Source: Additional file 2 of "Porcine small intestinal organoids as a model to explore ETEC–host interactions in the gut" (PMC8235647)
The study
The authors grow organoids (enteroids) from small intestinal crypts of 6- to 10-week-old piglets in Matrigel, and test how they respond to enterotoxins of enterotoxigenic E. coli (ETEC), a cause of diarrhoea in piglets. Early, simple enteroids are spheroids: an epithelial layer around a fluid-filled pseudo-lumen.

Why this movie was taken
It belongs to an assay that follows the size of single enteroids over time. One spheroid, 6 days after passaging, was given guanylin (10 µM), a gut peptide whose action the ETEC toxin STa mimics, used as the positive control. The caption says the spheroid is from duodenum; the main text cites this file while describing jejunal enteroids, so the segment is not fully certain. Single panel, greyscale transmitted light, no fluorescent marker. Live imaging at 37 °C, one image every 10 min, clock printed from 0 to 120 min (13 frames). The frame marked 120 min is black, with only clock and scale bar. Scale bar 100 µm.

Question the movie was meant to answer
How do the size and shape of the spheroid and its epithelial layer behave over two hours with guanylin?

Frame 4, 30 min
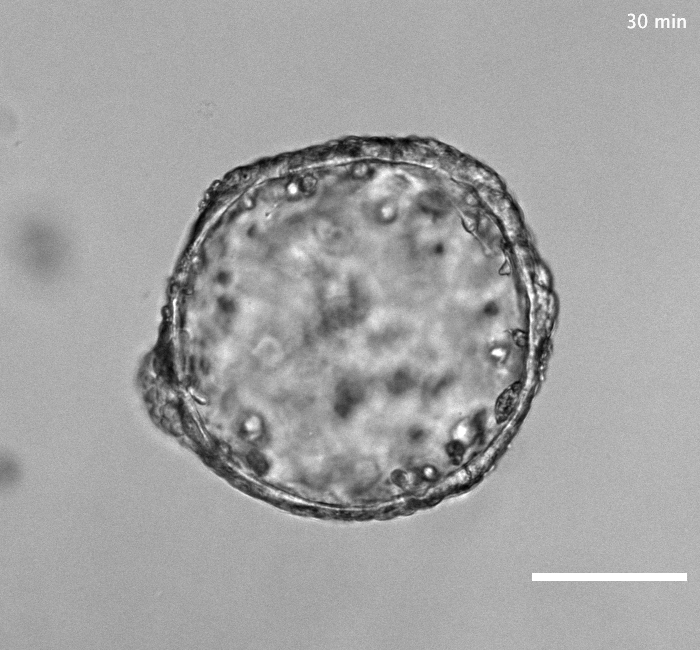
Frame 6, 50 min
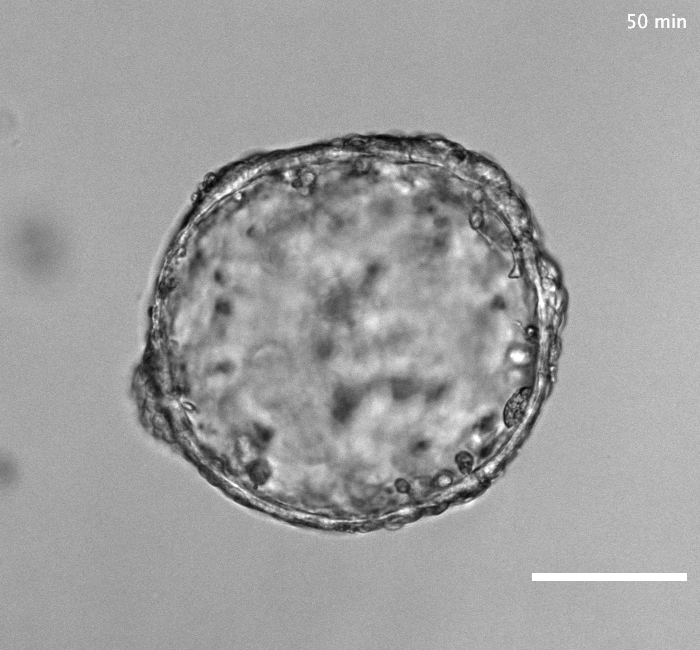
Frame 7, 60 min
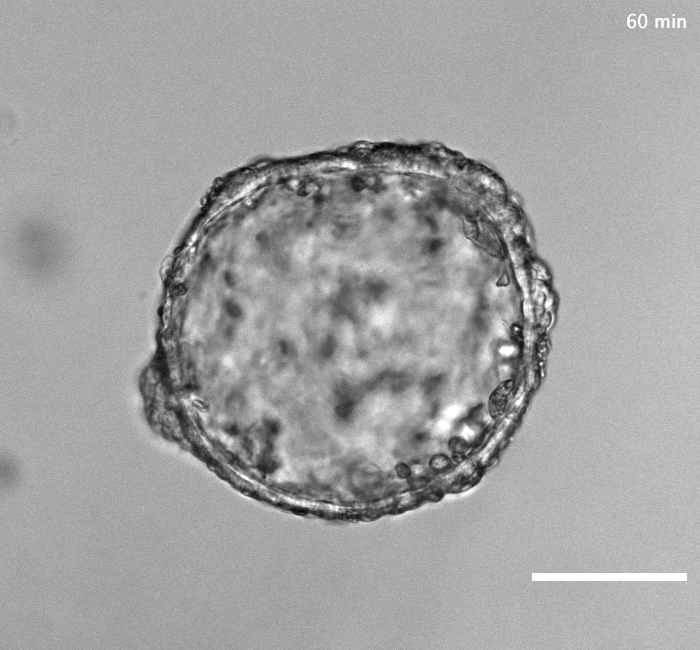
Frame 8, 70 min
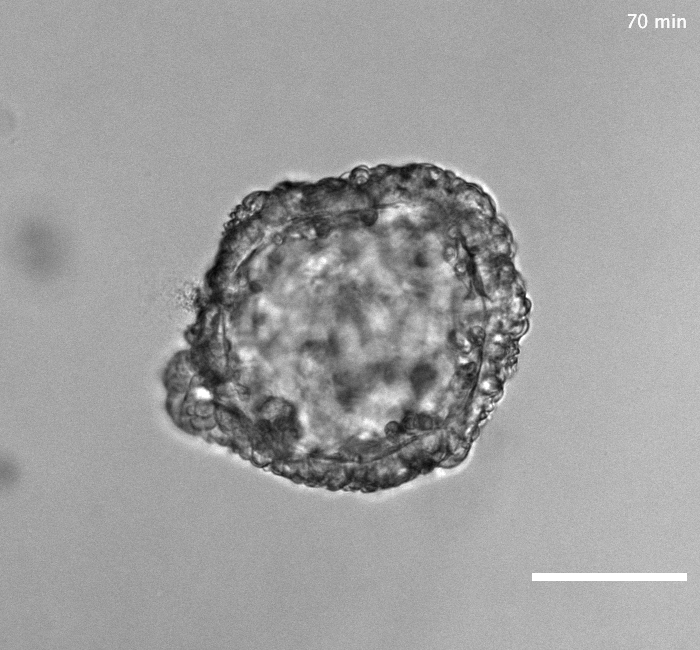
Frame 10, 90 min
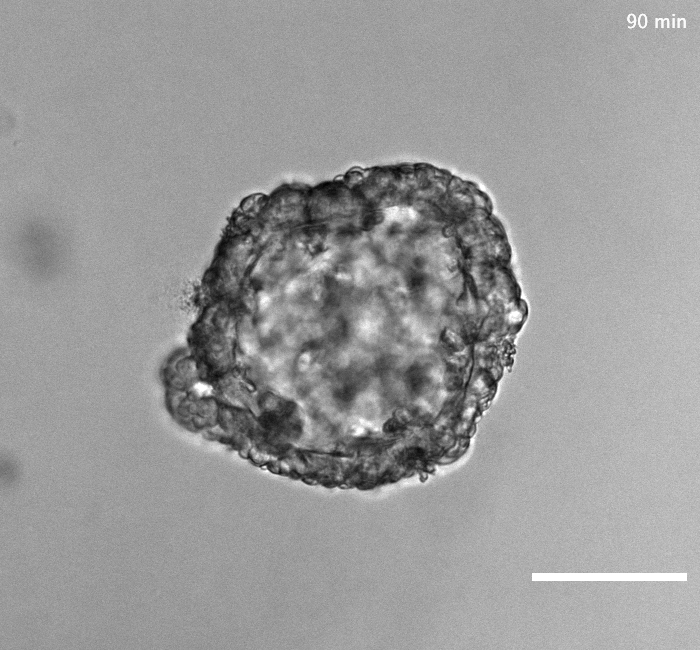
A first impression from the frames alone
Draining overshoots: the leak seems to open near 263 µm but close only near 197 µm, below the starting size. The lumen does not stop emptying when it returns to the size it held at 0 min (about 170 µm). It falls to about 130 µm at 80 min and is refilling by 90 min. A junction that simply opens above a set tension should close again before the shell is smaller than a state it was already holding. The undershoot points to hysteresis: a discrete breach or remodelled junctions that stay open at low tension, or active epithelial contraction expelling fluid (inference). It also suggests the 0 min shell was already under some tension. Loss spread over 20-30 min is slower than a simple burst might suggest, so a narrow or partly blocked escape path is plausible.

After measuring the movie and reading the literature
Burst gut spheroid empties below its starting size
In one piglet gut spheroid that had swollen for 50 minutes, the cavity drained until it held about half the fluid it had at the first frame and then refilled; a local tear in the stretched wall is the likeliest reason, but the tear itself was not seen.

This is one event in one spheroid. No dye, inhibitor, 3D stack or frame before guanylin exists, so the cause cannot be tested here.

What is seen: the spheroid fills for 50 minutes and its wall thins from 24 to 12 µm. It begins to lose fluid between 50 and 60 minutes. At 70 minutes the lumen is back to its starting 171 µm, and at 80 minutes it is 140 µm across with a wall of 30 µm. Taken as a sphere, that is 55% of the starting lumen volume, or 45-67% allowing for tracing error. It then refills, somewhat more slowly than at first.

The undershoot is very probably real. An automatic outer outline shows it, though only by 10% in area. Outer and lumen losses agree, partly by luck, since the first outline is slightly too large. Background blur width is constant, but contrast drifts slowly. A large focus jump is unlikely; the movie cannot exclude a small error.

By eye, a clear blister stands on the left outer wall at 60 minutes and a granular cloud lies outside it from 70 minutes. This suggests a local tear. Several points weaken it: fluid loss starts before the cloud is visible, my texture measure gave equally high values in control sectors, and granular matter was already on the wall at 0 minutes.

Hysteresis is compatible but not shown. A torn, pressurised shell should empty until its pressure is gone, and the first frame, taken after guanylin was added, need not be a resting state. The quoted diameters are extremes sampled every 10 minutes, not thresholds. Recoil and contraction look alike here. A micrometre-sized hole would suffice at an assumed 300 Pa, so no blocked path is needed (inference).

The ileal spheroid in the other movie passes the same size, reaches 301 µm and does not collapse. The undershoot therefore has no repeat, and the failing size is not general.

The source paper reports rupture, collapse and reswelling, and pictures the small 80 minute state in Fig 2D without saying it lies below the start. In that figure the T0 and T110 labels appear exchanged relative to the movie, which the published correction does not mention.

The nearest paper, on mouse pancreas organoids, describes collapse to about, and on average slightly below, the initial size, with a leak that closes below a threshold. Hydra spheroids rupture locally and reseal. What remains new is a measured pig gut example.

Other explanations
1. Active contraction as main cause: about 12%; as a helper alongside recoil, possible and not excluded. For: wall thicker than at start, outline less smooth (solidity 0.986 at 50 min, 0.969 at 80, but only 0.976 at 0). Against: passive shortening looks alike. Untested: myosin inhibitor.
2. Reversible junction opening with a lower closing tension (hysteresis) without a tear: about 15%. For: loss spread over 20-30 min and already under way at 60 min without a visible cloud. Against: blister and cloud at one place, seen by eye only. Untested: tension, luminal dye.
3. Absorption or secretion switched off: about 4%. Against: peak net loss 3.4 x10^6 µm³ per 10 min is over three times the mean filling rate, with prompt refilling. The refuting test named by the first reader (dye retention) was not done.
4. Focus or off-centre section: about 2%. A fixed sphere cut about 48 µm off centre would give similar diameters (inference). Against: blob blur constant, bud and walls sharp at 80 min. For: slow contrast drift.
5. Other or mixed: about 2%.

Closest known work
Nearest: PMC7903752 (opened). Mouse pancreas organoids inflate, suddenly collapse "to about its initial size" and expand again; minimum area falls on average slightly below initial area; the model opens a leak above a cell distance limit and closes it below a given threshold. Same: burst, undershoot, leak stopping on relaxation. Differs: pancreas, no secretagogue, 30 min light sheet interval. Left as new: the size of the undershoot in 1 pig enteroid, and a blister and granule cloud seen by eye.
PMC8235647 (source, opened): rupture and reswelling of this spheroid.
PMC11925399 (opened): Hydra spheroids rupture at local holes that typically reseal within about 10 min, some open nearly 1 h; muscular, two-layered tissue.
PMC8664257 (opened): Hydra inflation and deflation by rupture at critical stretch.
PMC6008045 (opened): zebrafish endolymphatic sac inflates slowly and deflates quickly through a built valve.
PMC8336346 (opened): correction to the source.
Ruiz-Herrero et al. on hydraulically gated oscillations: met only as cited in PMC7903752, not read.

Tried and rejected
Fixed-box texture for the granule cloud failed because the wall crosses the box. A box following the wall rose at 70 min (5.3 to 11.6), but control sectors reached 11.8: this measurement does not support a unique cloud. Speckle matching did not show one fixed granule pattern: best 0.35 after the cloud, up to 0.30 before it. Basal roughness could not be compared with 0 min because that frame's outline took in an outside object. Reversed movie order, suggested by the figure labels, was rejected: the spheroid would have to shrink first under guanylin and granules gather into the wall.

